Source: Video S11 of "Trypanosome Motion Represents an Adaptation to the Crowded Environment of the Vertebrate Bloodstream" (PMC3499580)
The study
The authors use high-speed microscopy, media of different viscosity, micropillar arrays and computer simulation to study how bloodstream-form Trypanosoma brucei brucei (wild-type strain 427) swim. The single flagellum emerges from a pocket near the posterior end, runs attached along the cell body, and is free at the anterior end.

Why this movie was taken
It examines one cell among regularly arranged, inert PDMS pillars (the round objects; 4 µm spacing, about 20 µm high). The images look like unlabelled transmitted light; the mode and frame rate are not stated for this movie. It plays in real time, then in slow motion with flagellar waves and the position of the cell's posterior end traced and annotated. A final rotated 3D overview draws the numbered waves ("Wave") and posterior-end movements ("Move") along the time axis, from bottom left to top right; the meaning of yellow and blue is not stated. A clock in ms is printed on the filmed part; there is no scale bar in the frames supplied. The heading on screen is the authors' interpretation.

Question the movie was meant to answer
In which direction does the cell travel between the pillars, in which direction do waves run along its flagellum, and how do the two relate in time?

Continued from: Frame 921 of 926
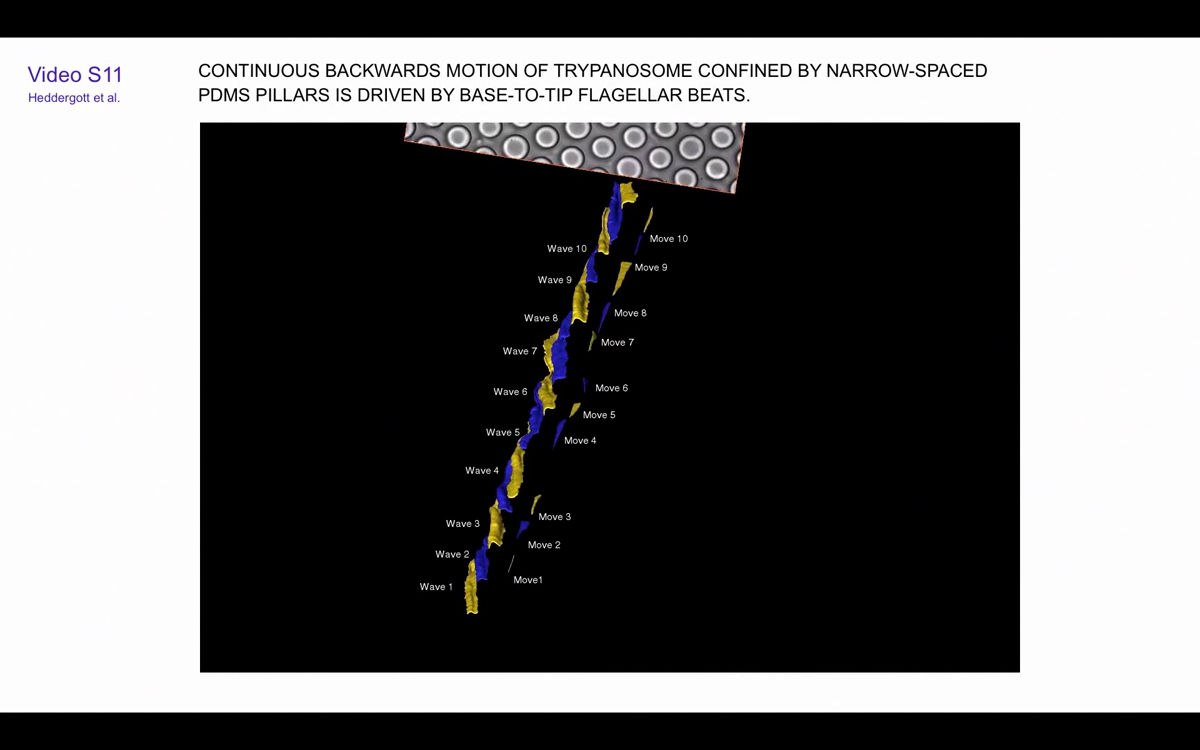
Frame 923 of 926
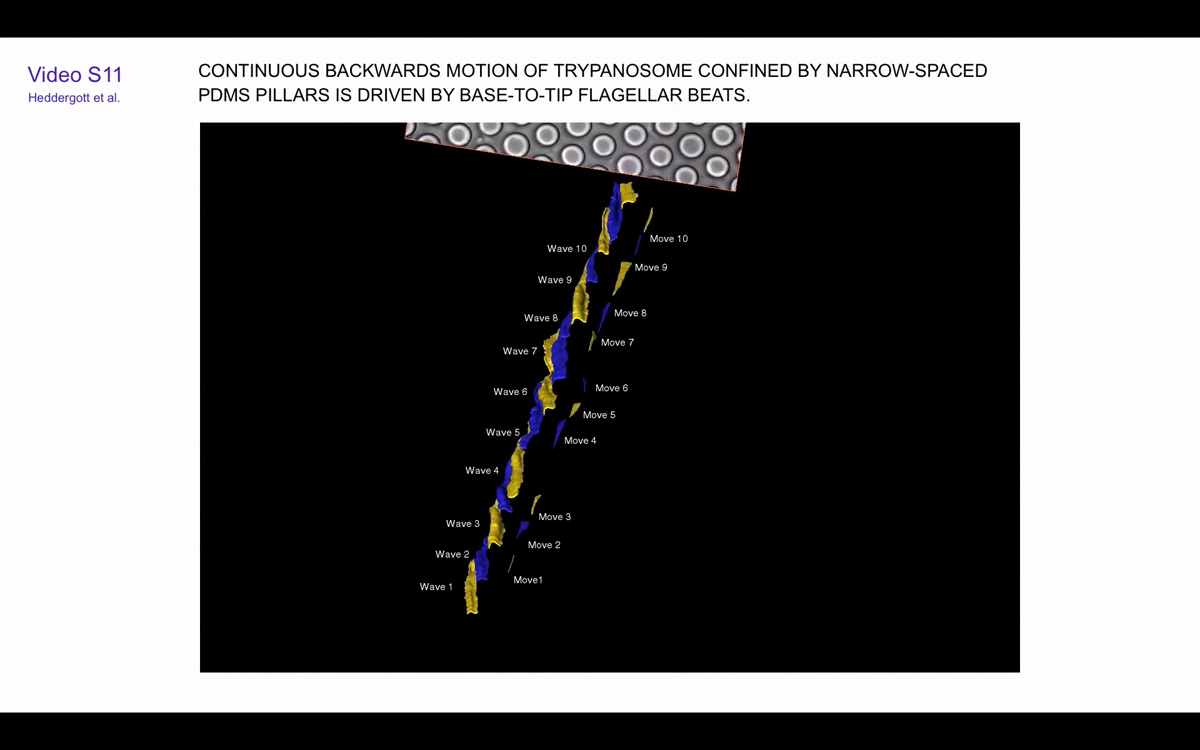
The trypanosome shows no new behaviour. Its flagellar bands, posterior-end segments and labels all stay in place, and the pillars' barely detectable shift comes from the display, not from the cell or from flow. This interval therefore adds nothing on beat rate, delay or travel, and the still record does not mean the motor stopped.

The conclusion is unchanged: in this one cell, repeated bends ran toward the trailing tip while the posterior end led in unequal steps, roughly one per beat through the first ten or eleven. Probably the flagellar motor kept the rhythm, while body elasticity and pillar contacts set how far each beat carried the cell. Where each bend began remains inferred, because the traces start mid-cell.

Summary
The bloodstream trypanosome swims by bending one flagellum attached along an elastic body, and viscosity stops it coasting between bends. In the real-time section, one cell threads about five pillar spacings in 4.4 s, roughly one body length per second, without sustained reversal; its pace nearly doubles after the first 1.6 s. In slow motion (161–1228 ms), traced bends run repeatedly toward its trailing tip, about twelve per second on average but at intervals of roughly 30–150 ms, while the end marked as posterior leads. Steps are unequal: the leading end advances through Moves 1–3 by about 530 ms, hardly advances until about 650 ms although beating continues, then moves on. Around 779–811 ms its hooked end opens out; Move 6 swings the posterior end sideways and Move 7 swings it back, with no net gain. During Moves 8 and 9, near 960–1120 ms, it slides past a pillar and gains about 0.6 of a spacing, although the beat is then slower rather than faster. Later, the tail catches up more than the front advances. Probably dynein sets the rhythm, while body elasticity and pillar contacts determine how far each beat carries the cell.

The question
Largely answered, with direction clearest. The cell travels posterior-first if the authors' end assignment is right; frames 1–71 show sustained travel and frames 189–653 show the marked end leading. Bends run toward the trailing tip, hence base-to-tip (frames 189–421, 653). In other work, base-to-tip beats also drove T. brucei backward where there were no obstacles (PMC4752354). In time, moves accompany waves about one to one through the first ten or eleven beats. By the clock, each move begins about 35–165 ms after its wave is first traced, on average about 90 ms or one beat, usually while that bend is still running down the flagellum. The lag is longest around the stall before 650 ms and shortest for Moves 3 and 9–11. Moves 6 and 7 cancel each other, so one beat does not guarantee one forward step. Traces start mid-cell, so initiation at the base is inferred and true lags are longer if bends do start there. A new bend is usually first traced as the one two ahead leaves the tip, so beat intervals partly depend on how the authors divided the flagellum; one cell traced by hand cannot prove causation.

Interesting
1. Beating continued while the leading end stalled (about 530–650 ms). The elastic body may store bend and release it when a passage opens. Moderately sure of the stall, less of storage, since vertical motion could hide progress. Test: fast three-dimensional imaging of the body's curvature, comparing pillars of different spacing or stiffness.

2. The posterior end hooked against pillars, opened out, swung across the gap and back, then slid along a pillar face into the next gap. Obstacles may steer a backward-swimming cell mechanically, without sensing. Fairly sure of the sequence, unsure of the mechanism. Test: vary pillar shape and layout, and compare the turns with simulations of a passive elastic body.

3. Other cells flexed without travelling through the array: one beside debris and one at the edge stayed, and a third stayed by its pillar until it faded, probably out of focus. They could be snagged, beating in the opposite or mixed direction, or unhealthy. Sure they did not travel while visible; the cause is open. Test: label both cell ends, track many cells, and relate wave direction, contact and travel, including whether cells switch wave direction on entering the pillars.

